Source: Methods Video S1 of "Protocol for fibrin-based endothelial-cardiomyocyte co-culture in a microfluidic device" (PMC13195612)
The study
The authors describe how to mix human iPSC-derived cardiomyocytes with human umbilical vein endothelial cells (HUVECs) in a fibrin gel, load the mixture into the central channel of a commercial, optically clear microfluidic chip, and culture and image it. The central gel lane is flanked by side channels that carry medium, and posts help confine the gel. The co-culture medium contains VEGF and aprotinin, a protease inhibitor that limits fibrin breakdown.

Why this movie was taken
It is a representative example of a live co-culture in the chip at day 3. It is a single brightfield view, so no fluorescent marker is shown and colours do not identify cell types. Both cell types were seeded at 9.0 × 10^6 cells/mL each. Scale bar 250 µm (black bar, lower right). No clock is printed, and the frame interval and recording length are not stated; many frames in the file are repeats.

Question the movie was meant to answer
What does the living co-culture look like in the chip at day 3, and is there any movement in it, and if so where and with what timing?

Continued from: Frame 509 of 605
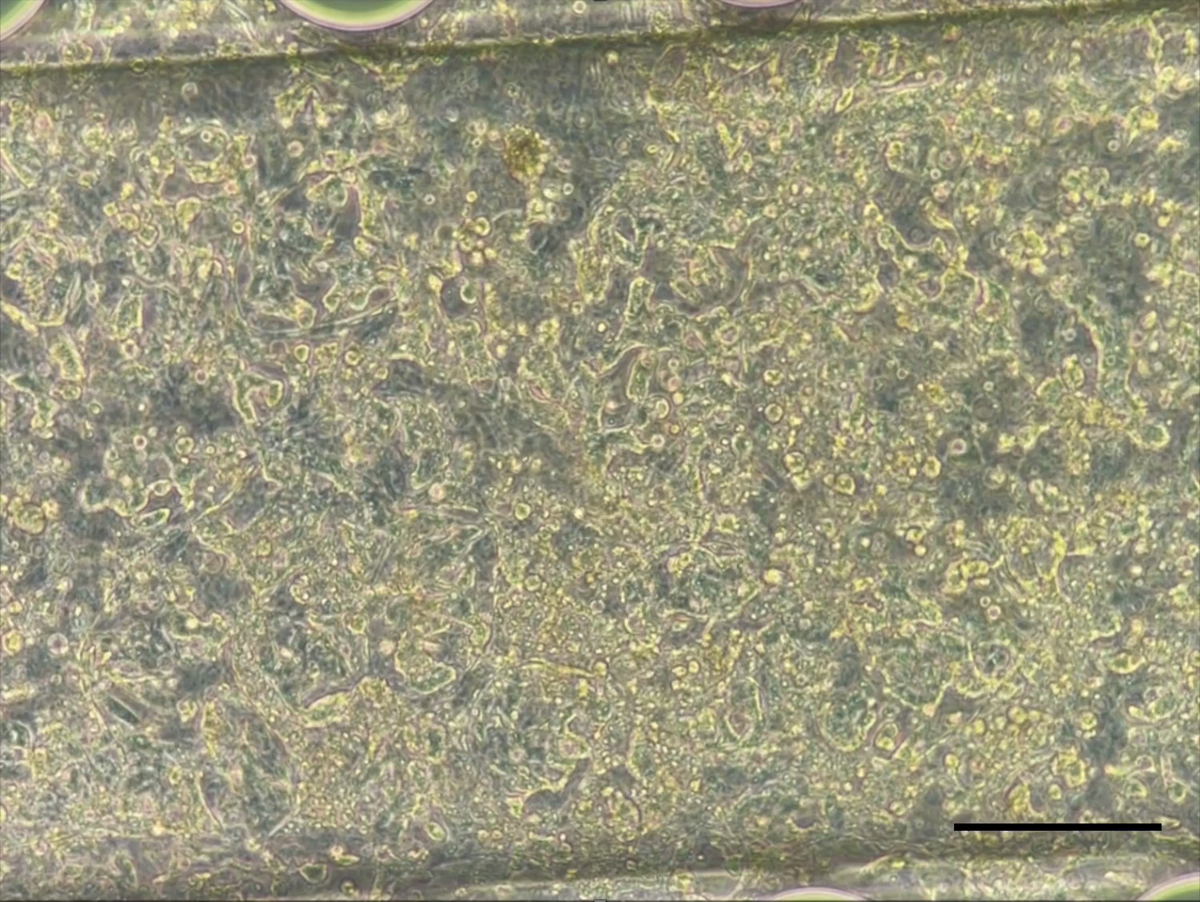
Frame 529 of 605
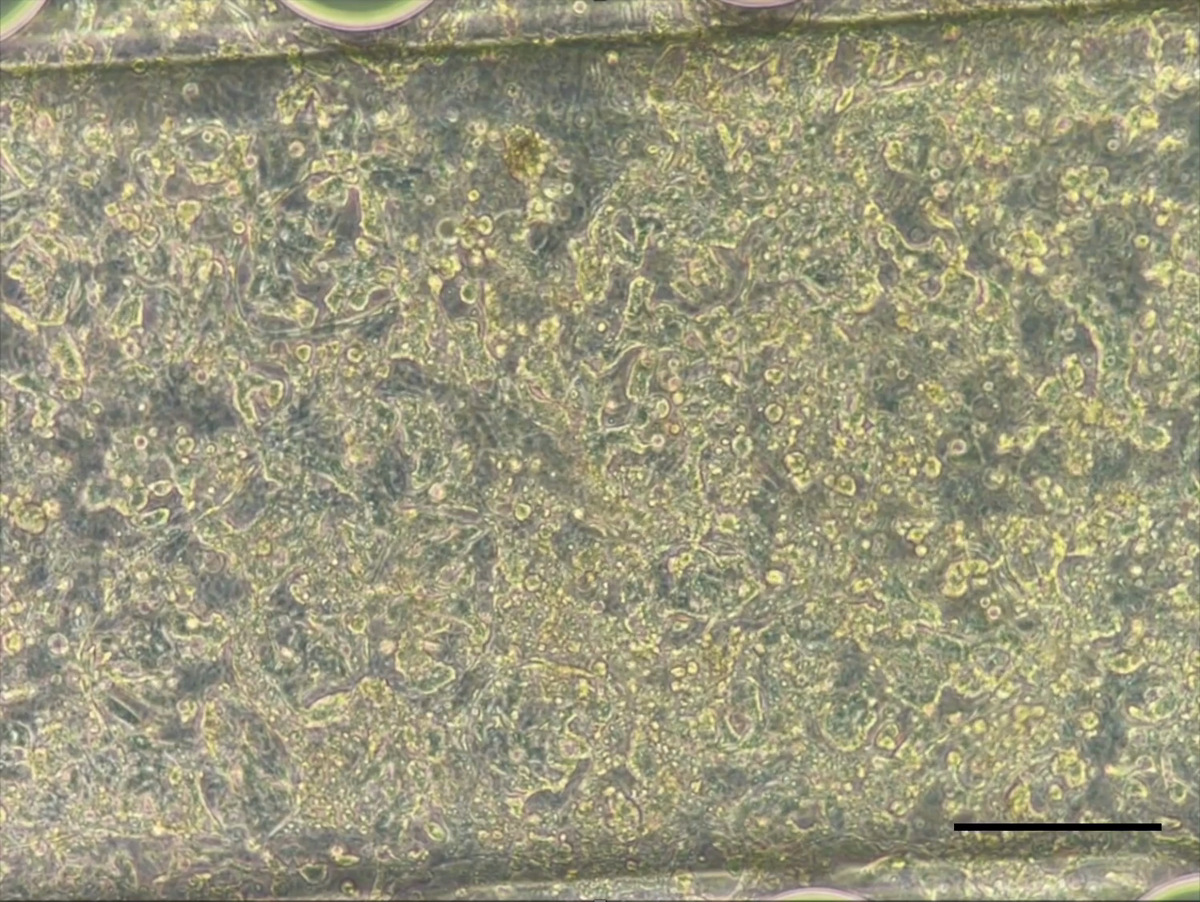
The co-culture shows no contraction I can resolve across the lane. The largest change comes late, in the half rich in round cells: a small ring-like structure and a nearby row of round cells keep their outlines through most of the interval, then lose fine detail at the end. The branching strand, the larger clumps and the cell-poor spaces around them hold their positions, so nothing is drawn toward a common point.

A contracting cardiomyocyte can move neighbours along the viewing axis as well as sideways, so local blurring could in principle be a pull out of focus. Without sideways displacement or a visible recoil, image smoothing is the likelier cause. These cells have probably not rounded up, detached or died, because their surroundings stay in place. A repeated blur and recovery here would be better evidence of beating; for now no rhythm can be assigned.

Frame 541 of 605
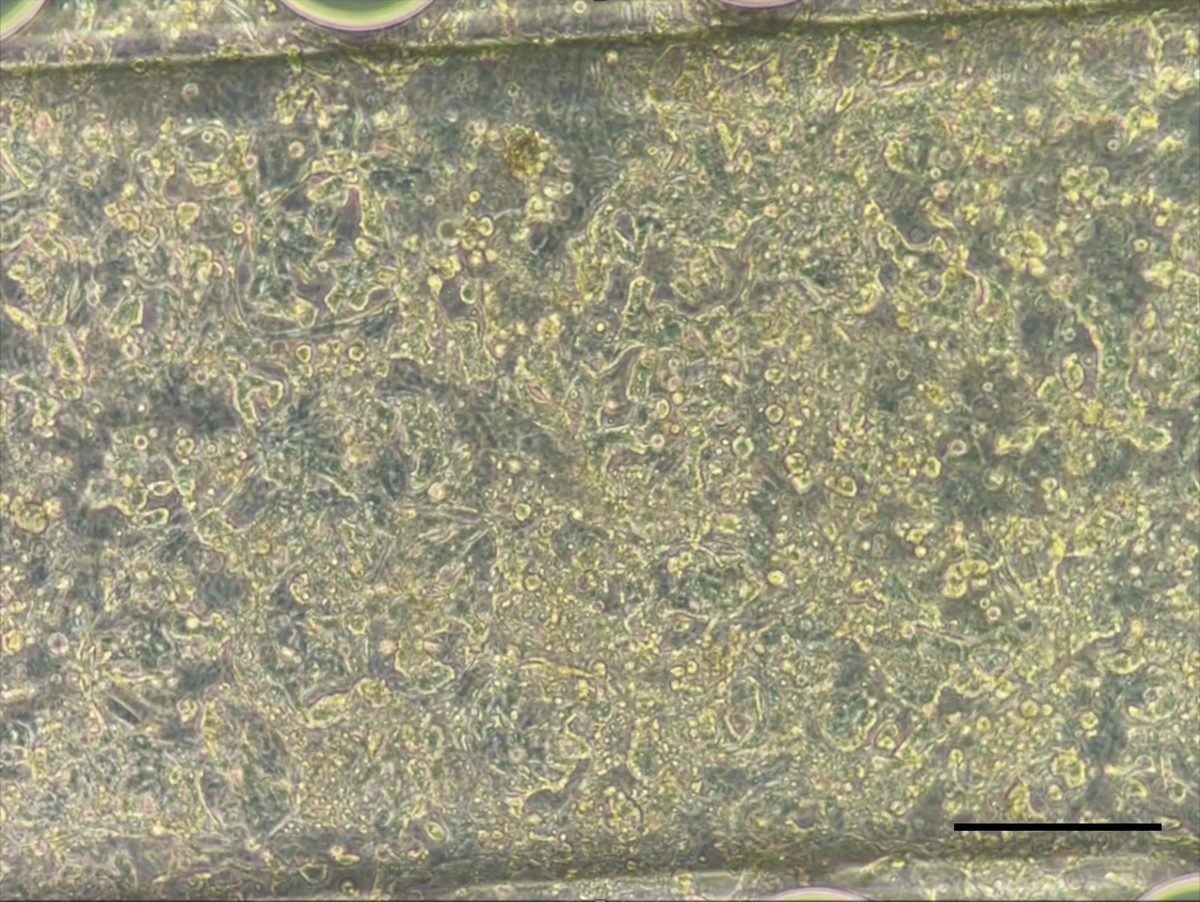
The co-culture stays mechanically quiet, with no contraction I can resolve. In the half of the lane rich in round cells, the branching strand keeps its bends, the crescent-shaped space keeps its width and curved rim, and the round cells and clumps around the darker, cell-poor patches hold their spacing. Slight changes in fine texture have no common direction and do not exceed the flicker between neighbouring frames.

The last note left open a pull out of focus, which would need a repeated local blur and recovery. None stands out here, so image smoothing remains the better reading. Cardiomyocytes relaxed between beats, or twitching too weakly to deform the fibrin and their neighbours, would still look like this, so no rhythm can be assigned. The unchanged strand and rim also show no visible endothelial remodelling or matrix breakdown.

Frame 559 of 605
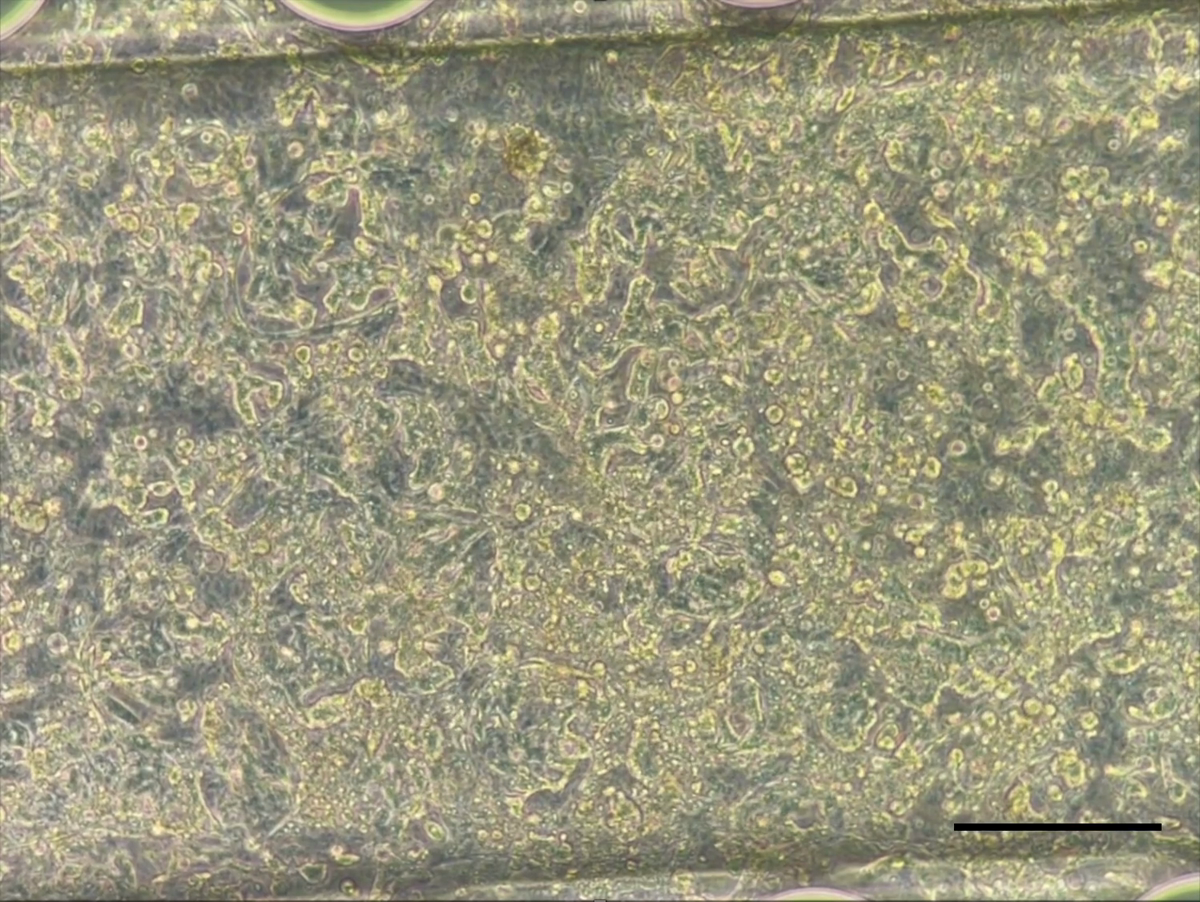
The co-culture shows no contraction I can resolve over this interval. In the half of the lane rich in round cells, the branching strand keeps its bends, the crescent-shaped space keeps its width, and the clumps below it hold their spacing, with only edge contrast varying. In the half rich in elongated cells, a few outlines around the small gaps look slightly different at the end than at the start. The long curved strands and the lane walls stay put, and no inward pull followed by recoil can be followed.

Small differences among elongated cells could come from a few cardiomyocytes shortening, with their force absorbed by nearby fibrin and adherent cells, but focus or compression could produce the same effect. The half rich in round cells therefore gives no sign of being driven by a coupled, beating group at the moments compared. Whether weak local twitching occurs elsewhere, and with what rhythm, remains unresolved.

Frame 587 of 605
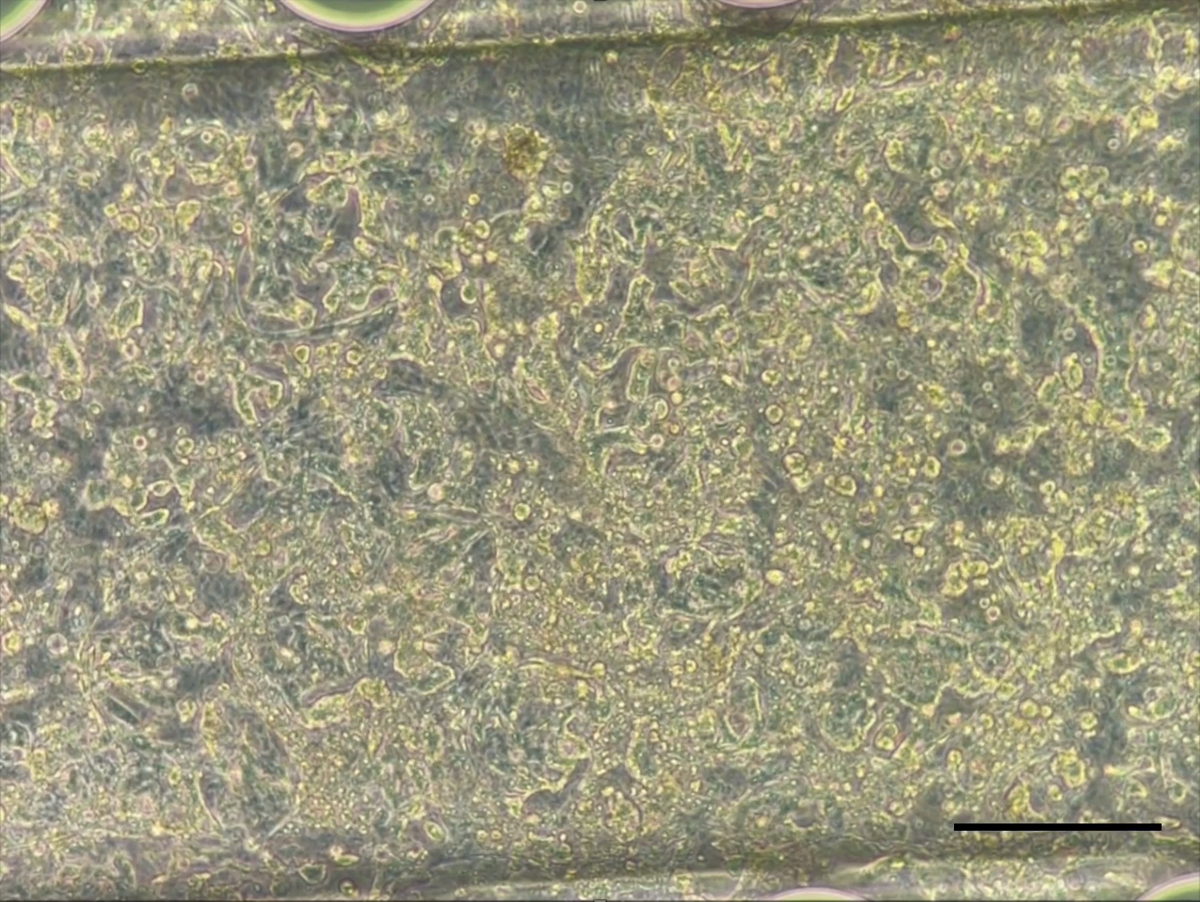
The co-culture stays mechanically quiet, with no contraction I can resolve. In the half of the lane rich in round cells, a clump of rounded cells, the thin branching strand beside it and a ring-like structure nearer the lane wall keep their spacing. Their outlines sharpen and soften slightly, without a shared direction or a pull followed by recoil, which fits focus or compression better than shortening. In the half rich in elongated cells, the small differences noted last time do not develop into a repeated movement that I can follow.

These rounded cells probably sit in fibrin that is under little changing load. Either no strongly beating cardiomyocyte group is mechanically connected to them, or its pull dies out over the intervening gel and cells. Cardiomyocytes relaxed between beats, or brief twitches missed between the moments compared, remain possible, so no rhythm can be assigned.

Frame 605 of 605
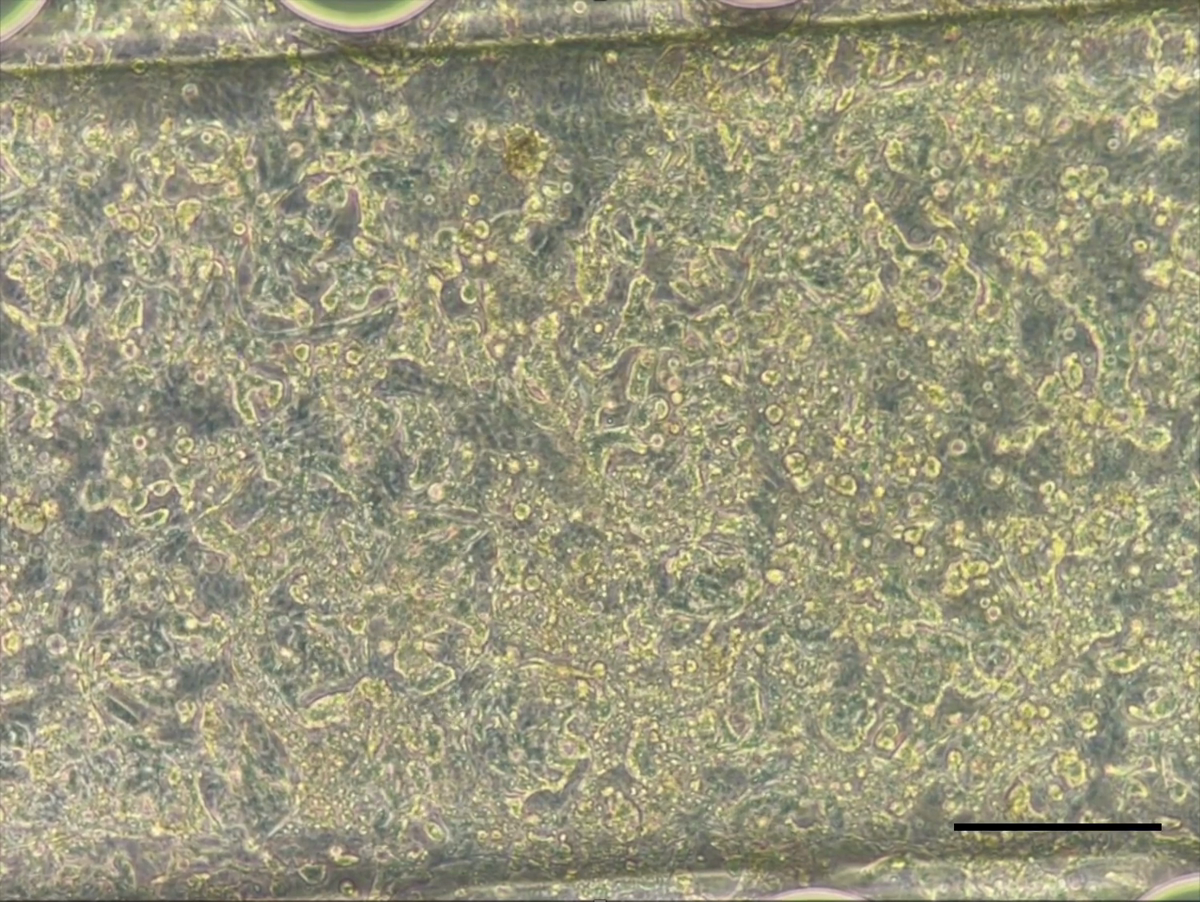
The co-culture ends with no contraction across the lane. The largest differences are again around the small gap in the half rich in elongated cells, where the two bright-edged cells vary slightly in outline and apparent separation. The large round cell nearby, the long curved strands and the lane walls keep their places.

Variation has returned to this patch several times, so my earlier argument that it merely wanders between regions was too firm. A small cardiomyocyte group twitching there, its pull damped by fibrin and adherent neighbours, remains possible. High-contrast edges would also exaggerate focus or compression changes, and I cannot follow a clear pull and recoil.

At day 3, then, the movie shows a densely populated gel of spread and round cells with stable cell-poor spaces. It shows no visible lane-wide synchronous beating at the moments compared. Any beating is probably local and weak, or too brief to catch, and its rhythm cannot be measured here.

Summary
Human cardiomyocytes and endothelial cells share a fibrin gel that fills a lane just under 1 mm wide. By day 3, many cells have spread and branched, while others stay round. Smooth-edged, cell-poor spaces could be early lumens or degraded fibrin. In other cultures, calcium-triggered sarcomere shortening makes iPSC-derived cardiomyocytes pull rhythmically on neighbours and matrix. Here the lane walls, posts and most cells hold position from frame 1 to 605, with no visible remodelling.

Comparing the frames again changes my reading of one area. In the half rich in elongated cells, near a dark compact clump, the tissue around a cell-poor gap looks different at frame 81: the gap appears narrower, and nearby round cells and curved strands look rearranged. By frame 293 the arrangement resembles frame 1 again, as it does at 509 and 605. This reversible local change fits a contraction and relaxation, so my repeated "mechanically quiet" was probably too strong for this area. Focus or compression may contribute. Times in seconds are unknown.

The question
Partly. The movie clearly shows what the day 3 co-culture looks like: a dense gel of spread and round cells with stable cell-poor spaces (frames 1 and 605). Movement is only partly answered. Frame 81 against frames 1 and 293 gives the best evidence for a reversible pull, confined to the half rich in elongated cells. The change noted near frame 141 may be related, but I cannot show that it involved the same cells. The half rich in round cells shows no comparable displacement, so I see no lane-wide synchronous beat at the moments compared. Timing is not answered: repeated frames, sparse comparisons and the missing interval prevent any beat rate or regularity estimate.

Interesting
First, the possible pull stays local although cells fill the lane. Cardiomyocytes may be coupled only in patches, with endothelial cells and fibrin damping their force. Confidence is low to moderate. Displacement tracking of the original video, with calcium imaging and connexin-43 staining, would separate electrical isolation from mechanical damping.

Second, the smooth-edged spaces keep their borders, and some hold round cells. They could be endothelial lumens or pockets of degraded fibrin. I am confident they are stable here, but not of their identity. CD31 staining, labelled fibrin, confocal sections and dextran perfusion would distinguish these, and varying aprotinin would test degradation.

Third, one half of the lane holds more elongated cells and the other more round ones. Uneven loading, local matrix stiffness, focal depth or cell death could cause this. Confidence in the difference is moderate, and in any cause low. Troponin and CD31 staining with a viability dye, mapped through the depth of replicate chips, would test it.

